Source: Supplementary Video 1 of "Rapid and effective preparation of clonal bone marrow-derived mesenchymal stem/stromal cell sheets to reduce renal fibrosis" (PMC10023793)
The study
The authors make cell sheets from human clonal bone marrow-derived mesenchymal stem/stromal cells (cBMSCs). They compare cells used straight from a frozen bank ("freeze-thawed") with cells revived from an earlier bank and passaged twice in culture before use ("freshly harvested"), both at passage 10.

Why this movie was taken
It is the freshly harvested condition of a pair of live-imaging movies; the freeze-thawed condition is in a separate movie. A single-cell suspension was seeded onto a 35-mm tissue culture-treated dish and filmed by time-lapse in a stage-top incubator (n = 3). The view is a single greyscale panel that looks like phase contrast, with no fluorescent marker. Printed labels give 10x magnification, a 100 µm scale bar and a clock running from t=0 to t=105; the clock has no unit, but minutes are likely from the paper's other time points. The frame interval is not stated, and many frames in the file are repeats.

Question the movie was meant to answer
How do freshly harvested cells behave on the dish during the period after seeding, and when do any changes occur?

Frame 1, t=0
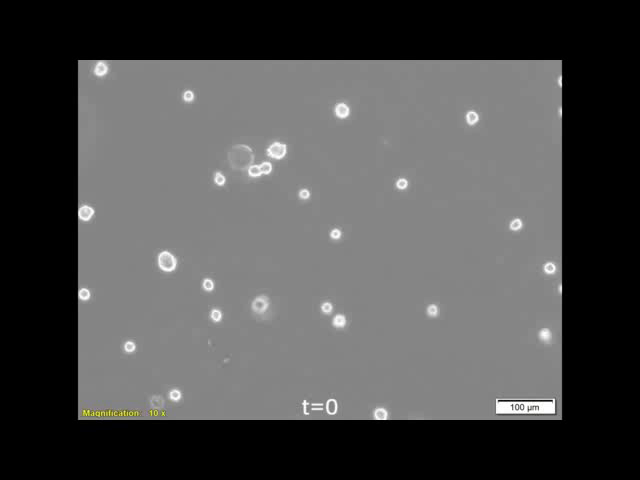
These are human clonal bone marrow stromal cells just after seeding, mostly still rounded and not yet spread. Adherent cells of this kind pull into spheres when detached, because cortical actomyosin tension is no longer balanced by grip on a substrate. To spread again, such cells normally settle, bind adhesive proteins (typically fibronectin or vitronectin adsorbed onto the plastic) through integrins, then push out the membrane with polymerising actin while new adhesions anchor it. Cell sheets depend on this step, since cells must hold the dish before they can join one another. The experiment asks how soon cells kept in culture for two passages begin it, for comparison with cells straight from the freezer.

At t=0 most cells are compact, about 20 µm across, with the bright phase halo of a tall, rounded body; none shows a broad, flat lamella. They lie well apart, apart from a touching pair, so early behaviour should mostly reflect cell–substrate contact. A few are larger, around 30 µm, and one has a knobbly edge, perhaps blebs or early protrusions. Blurred cells are probably still above the focal plane, settling. The pale, thin-rimmed sphere beside the pair may be a swollen, dying cell that has lost its dense contents. Rounding alone cannot show which cells have already attached.

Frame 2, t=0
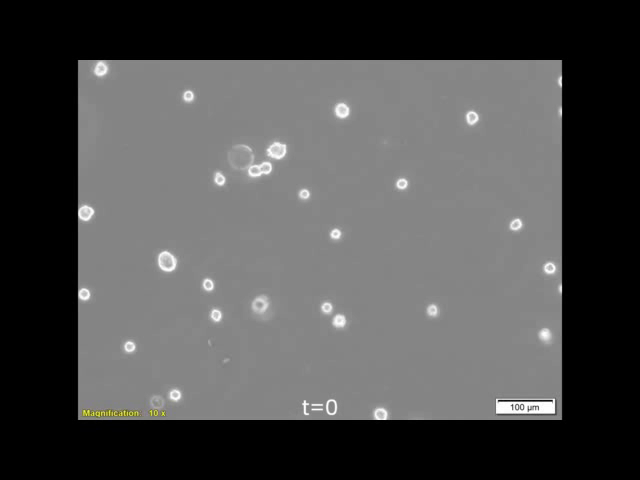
The cells have not visibly changed: every one keeps its position, rounded outline and bright halo, and none has put out a lamella. The clock still reads t=0, so this is almost certainly the same moment repeated in the file, and no biological time has passed. The stillness therefore says nothing about whether the cells are already held by integrins or only resting on the plastic, nor about a lag before spreading. The knobbly edge of the larger cell also cannot yet be sorted into blebs, which would swell and retract within a minute or so, or early actin-driven protrusions, which would persist and widen; only a later clock reading can separate them.

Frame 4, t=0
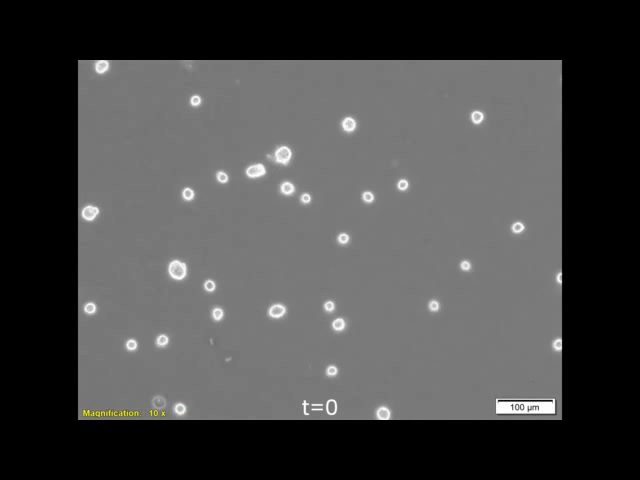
The cells are still settling, and many are not yet firmly held. Several rounded cells have moved by up to roughly 25 µm, each by a different amount, while others and the small debris hardly move; this suggests passive drift or rolling over the plastic rather than crawling, since none has a leading lamella. About six sharply focused cells have appeared in formerly empty spaces, and a blurred cell is now a crisp oval, as expected if cells are sinking from suspension. Real time has therefore passed: the label turns from t=0 to t=5 while this same picture is still shown, so the step probably took about five clock units.

The touching pair now forms one short oval with a faint internal boundary, perhaps through tighter cell–cell adhesion, though tilting could also overlap them. The knobbly cell has a smoother outline with a faint projection, and the large oval cell has gained a bump; such changing edges favour blebbing over spreading. The pale sphere beside the pair has gone, either drifted away or burst.

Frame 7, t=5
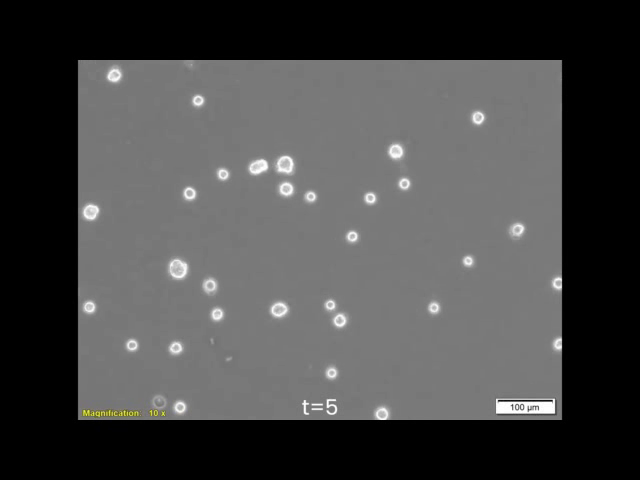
The cells are sorting into those that hold the plastic and those still loose. Many now stay within a few micrometres of their old positions, as expected if integrin bonds are starting to resist flow. Two others shifted about 25 µm, and one round cell apparently travelled nearly 100 µm, if it is not a new arrival. Most of the larger shifts share a direction and none has a leading edge, so residual medium flow is more likely than crawling.

Bumps on the two large cells have smoothed out, which supports blebbing: the cortex lets membrane bulge, then actomyosin pulls it back. Two rounded cells, and more faintly the knobbly one, now show a thin grey fringe around part of the bright body. These may be the first attempts at spreading, or flat blebs; only widening would decide it. No cell has a broad lamella yet. The pair again shows a clear waist, so its earlier compact outline was probably tilt rather than tighter adhesion.

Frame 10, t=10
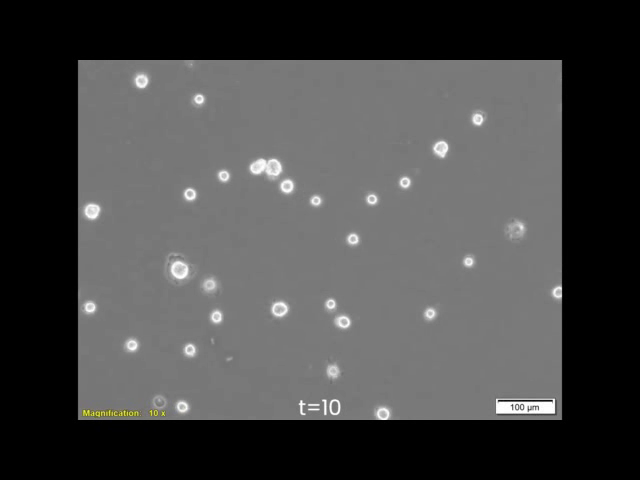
The first cells have begun to spread, and unevenly: a few flatten while most stay round. The large cell whose bumps had smoothed now has a thin, irregular skirt about 10 µm wide around a still-tall body, the first broad lamella in this movie. Such a skirt is expected when integrin binding activates Rac and Arp2/3, so branched actin pushes the edge outward on all sides.

The two fringed cells stayed in place as their fringes widened and bright halos faded, so those fringes were probably early spreading, not flat blebs. One, near the far edge, is now about 40 µm wide with almost no halo; flattening fits best, though rupture could also remove it. Another round cell has gained a spiky margin, perhaps filopodia, and two show one-sided fringes.

Other cells remain loosely held: some shifted 25–50 µm without lamellae, and the round cell that had travelled nearly 100 µm went about 80 µm further, keeping its size, so it was one rolling cell and not a new arrival. The knobbly cell now touches the pair, probably through drift. Uneven spreading probably reflects differences in settling time or adhesion.

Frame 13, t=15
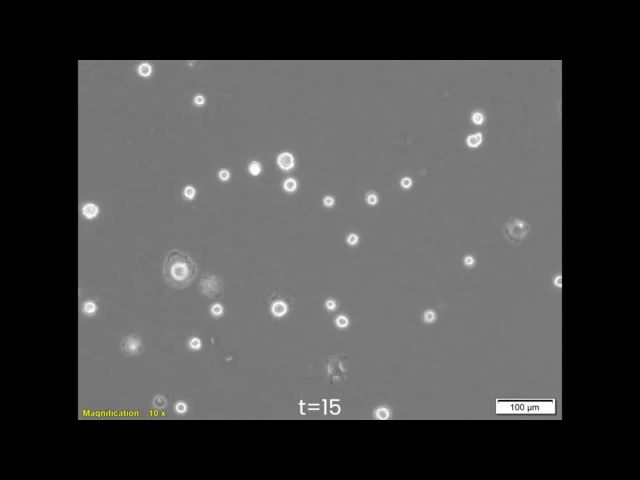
Spreading is gathering pace, but only in a minority: about five of some thirty cells now have a broad, flat margin, while most stay round. The skirted cell's lamella has closed into a nearly complete ring, and the cell is about 60 µm across (previously about 50). Its central halo has dimmed, as if the body is being drawn down into the spread sheet. This fits actin polymerising around the whole rim, with new adhesions holding each gain.

Its neighbour, an isolated lower-left cell and the spiky cell have each lost most of their halo and widened to about 40 µm, so that spiky margin was probably early spreading. The far-edge cell persists and has widened slightly, which favours flattening over rupture. One large round cell has put out a small, dark-tipped protrusion on one side.

Others remain loose: the knobbly cell has separated from the pair, so their contact was not firm adhesion. The pair itself has shortened to one bright body about 28 µm long, probably tipped on end. The far-travelling round cell, now slightly lobed, moved another 60 µm or so without a lamella and lies just beside a round cell that has kept its place, again as expected of rolling.

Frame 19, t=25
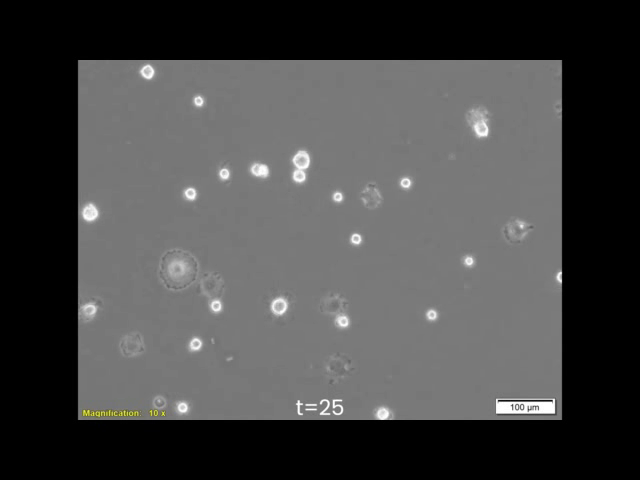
Spreading has recruited more cells, and individual cells make the transition quickly: about eight of some thirty are now broadly flattened, up from five. Three round cells have newly collapsed into thin, ragged sheets: one of the two lower-centre neighbours, one near mid-field and the upper member of the far upper pair. The lower-centre cell went from about 20 to 45 µm across. That needs more surface than a smooth sphere offers, so it probably unfolds stored membrane as actin pushes outward.

The skirted cell is now a nearly circular disc about 67 µm wide, its central halo mostly gone as the body sinks. Its dark, scalloped rim suggests ruffling and an edge advancing evenly without polarity. The far-edge cell has a dark point on one side, possibly a first asymmetry. The large lower-centre cell remains tall, but fine projections now surround it.

Most others stay rounded. Two upper cells have shifted into contact without lamellae, so weak attachment persists.

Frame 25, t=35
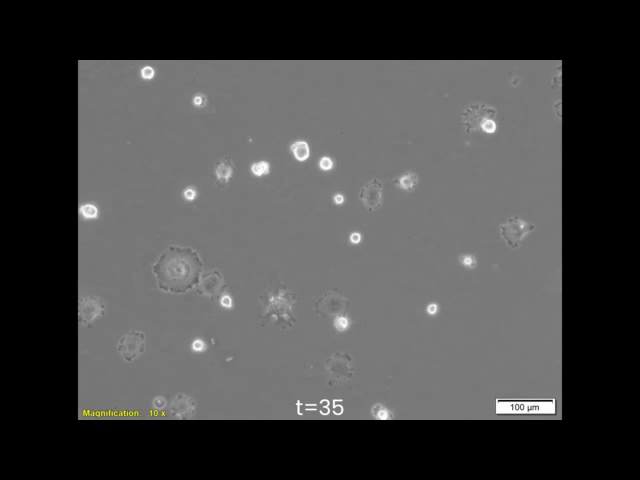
Spreading keeps recruiting cells while the earliest spreader starts to lose its circular form: about eleven of some thirty cells are now flat, with two more well on the way. The large lower-centre cell kept a tall body while projecting fine processes, then flattened within roughly five clock units into a spiky sheet about 65 µm wide. Adhesion probably accumulated under the round body before cortical tension gave way. The bright knobs left on it may be blebs or membrane folds.

The skirted cell has reached about 85 µm and become polygonal, and the far-edge cell has gained corners. This suggests that adhesions now hold some edge points while actomyosin tension straightens the edge between them, though neither cell is clearly polarised. The skirted cell's rim has met its flat neighbour, but contact alone does not show a junction.

The two upper cells that had touched have separated, one moving about 50 µm without a lamella, so they had not adhered firmly.

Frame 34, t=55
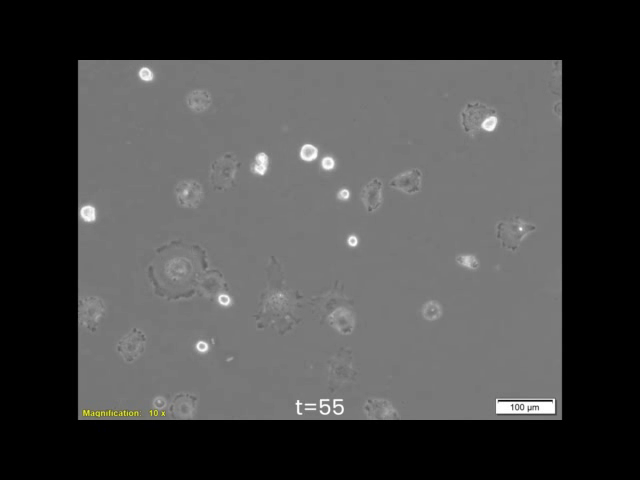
Spreading has become the majority state: about seventeen of some thirty cells are now flat, up from eleven, while some of the earliest spreaders begin to polarise. Two round upper-left cells kept tall bodies until late in the interval, then opened into discs about 45–50 µm wide within roughly 5–10 clock units. Such late, quick transitions again suggest that adhesion builds up before the rounded cortex yields.

The large lower-centre cell lost its bright knobs early, probably absorbing them as spare membrane, and sent out one narrow, ragged process that now extends about 55 µm. Actin growth is probably concentrating there, though the cell body has not followed, so this is not yet migration. Another cell has become wedge-shaped.

The skirted cell reached about 105 µm, with a wide, thin lamella around a central, probably perinuclear, region. It is rounder again, so its polygonal outline was transient, not an established step toward polarity.

About ten bodies stay tall and round. The pair that was touching at t=0 is still a bright, two-lobed body that pivots, so it remains weakly anchored; it could be two cells stuck together or one deeply constricted cell.

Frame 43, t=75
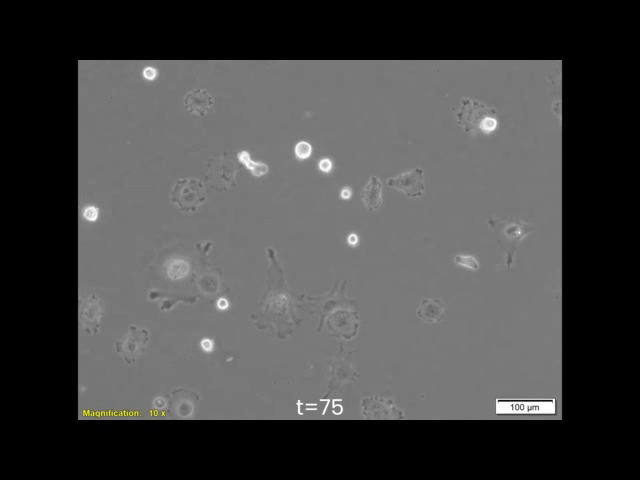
The early spreaders are now breaking symmetry, while recruitment of round cells has almost stopped. The skirted cell's thick rim, once nearly continuous, has faded except along two sectors, and the lower one is already breaking into dense patches. Ruffling and actin growth are probably concentrating there, perhaps as Rac activity becomes local. The rest of the lamella may have thinned below phase visibility rather than retracted. Its central body became phase-brighter again, about twice its excess over background at t=55, so it has probably thickened, perhaps as contractility recovers.

The far-edge cell kept its wedge shape at first, then drew out three arms; the longest reaches about 50 µm. Narrow arms between concave edges suggest adhesions holding the tips while actomyosin pulls the edge inward. The lower-centre cell's process has narrowed and gained a dense tip, perhaps a small ruffling pad, but its body has not followed. On its other side its flat neighbour has drawn out thin arms that meet its edge, an early contact that need not be a junction.

One small cell finished flattening and an oval one is elongating; about nine stay round. The former touching pair stretched to about 65 µm as a three-lobed chain, shortened to about 33 µm, then lengthened to about 60 µm. Contractility or blebbing is likely, though two cells rotating about a joint would look similar.

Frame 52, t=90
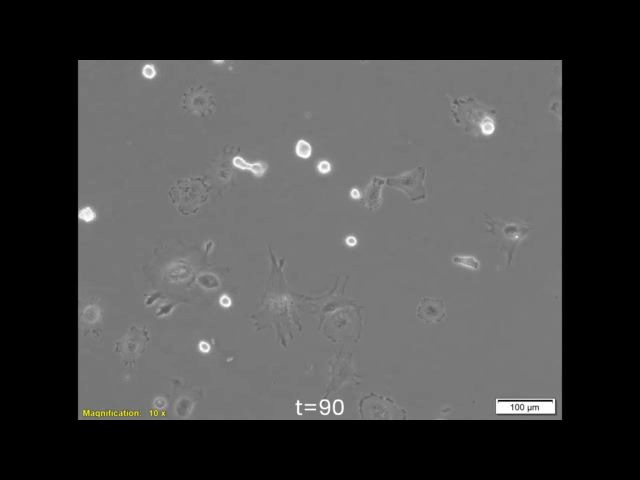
The population is now remodelling cells that are already flat, not recruiting new ones: none of the roughly nine round cells opened into a sheet. The lower-centre cell kept its process, but the dense tip thinned into a rod and then forked, while its opposite edge drew into spikes. Its body did not follow, so it is probably testing several adhesion sites without a settled front.

Around the skirted cell, the two patches of the lower rim became separate pads as the thin band joining them faded. The central body stayed bright to about t=80, then dimmed by half by t=90 and lengthened, so it flattened again. The upper pad shrank to a knob on a stalk that seems to lead to the neighbour, whose body has become oval. My earlier assignment of both sectors to the skirted cell is therefore uncertain.

The wedge-shaped cell nearest mid-field became more concave-sided, and its narrow end reached the elongated cell beside it, although a junction cannot be inferred. Some flat cells partly withdrew: the sheet nearest the pair lost its broad rim and left a small body with radial spikes, and the left-edge cell gained a bright, rounder centre. Such spikes are probably fibres still held at old adhesions. Two other upper-left discs widened only slightly, by about 3–5 µm. The constricted pair keeps reshaping without flattening, with a pale bulge on one lobe, which favours blebbing.

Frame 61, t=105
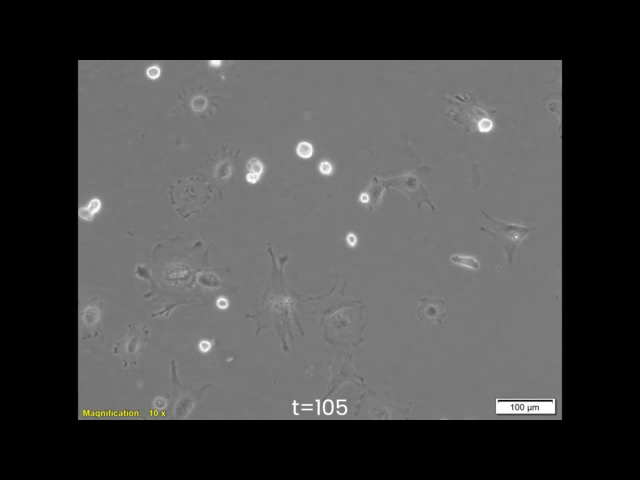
The flat cells are now turning broad edges into discrete arms, while some draw back and none of the remaining round cells flattens. The wedge-shaped cell near mid-field splits its broad end into two corners and extends the lower into an arm. The far-edge cell replaces a ragged edge with a narrow arm, and a lower-left cell draws out one of about 65 µm whose tip advanced roughly 40 µm since t=90. Probably adhesions hold the tips while actomyosin pulls the edge between inward; no body follows, so migration is not established.

The skirted cell's upper rim is visible again, supporting thinning rather than retraction. The knob I had linked to its neighbour now sits on that rim, so it probably belongs to the skirted cell. By t=100 the left lower pad lies about 50 µm away around the margin, no further from the cell's centre: either it slid along the edge or a new pad replaced it.

The upper disc now shows a bright central ring and radial spikes, joining the sheet near the pair and the left-edge cell in partial rounding. The pair folds into a knobbly cluster, and at t=105 a single round cell at the left edge abruptly becomes two-lobed, one lobe pale. Large blebs in weakly adhering cells are likely, early death possible. Spreading, visible by t=10 and in most cells by t=55, has thus given way to asynchronous shaping.

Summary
Human stromal cells become round in suspension because cortical actomyosin tension is unopposed. To spread, such cells normally bind adsorbed matrix proteins through integrins and push the membrane outward with polymerising actin. Here all cells began tall and rounded, and several kept drifting until about t=15; one rolled some 240 µm without a lamella, so early attachment was weak. Thin fringes appeared at t=5 and the first broad lamella at t=10. Recruitment was uneven: about five of some thirty cells were flat at t=15, eight at t=25, eleven at t=35 and seventeen at t=55. Many first formed roughly even discs, and the largest reached about 105 µm. Recruitment almost stopped after t=55, while flat cells began to lose symmetry. By t=105 several had narrow arms and concave edges, probably from adhesions holding the tips while actomyosin pulled the edge between them inward; three others had partly rounded up, leaving radial spikes. An early, even spreading phase followed by a contractile one is known in fibroblasts (PMC2581916). No flat cell clearly migrated, and about ten cells were still round.

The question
The movie answers partly. Freshly harvested cells start to spread by about t=5–15 (fringes in the picture first labelled t=5, lamella in the one first labelled t=10). Spreading is clearly under way at t=25 and includes most cells by t=55. From about t=55 the early spreaders polarise, and arms are plain at t=105, although some cells never flatten. Three limits remain. The clock has no printed unit (probably minutes), skips t=65, and up to t=50 each later picture carries two successive readings, so early times are uncertain by about five units. The delay between seeding and t=0 is unknown. Phase contrast shows spreading, not when adhesion begins. No sheet forms. In the companion freeze-thawed field, tall bright cells fell from 28 at t=5 to 6 at t=55 and 2 at t=105, against 30, 10 and 10 here; one field each cannot establish a difference.

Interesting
1. Several cells stayed tall, then flattened within about 5–10 clock units (a lower-centre cell by t=35, two upper-left cells by t=55). Adhesion may build to a threshold before the cortex yields; in epithelial cells tension drops transiently as spreading starts (PMC3728925). The timing is fairly secure, the mechanism is a guess. Test: image paxillin and F-actin by TIRF, with and without blebbistatin.

2. Clonal cells behaved very differently: one large cell spread first, while the large knobbly one was still round at t=105. Size alone therefore does not explain it. Cell-cycle stage, integrin level or damage might. The difference is clear, its cause unknown. Test: track single cells with a FUCCI reporter, surface β1-integrin staining and a viability dye.

3. The largest disc's continuous rim broke into separate pads by about t=75–85, and by t=100 one lay on a stalk about 50 µm further around the margin. Rac activity may become local as symmetry breaks. I am moderately sure of the pads, less of which cell owns each or whether that pad moved or was replaced. Test: a Rac FRET sensor with a membrane label.

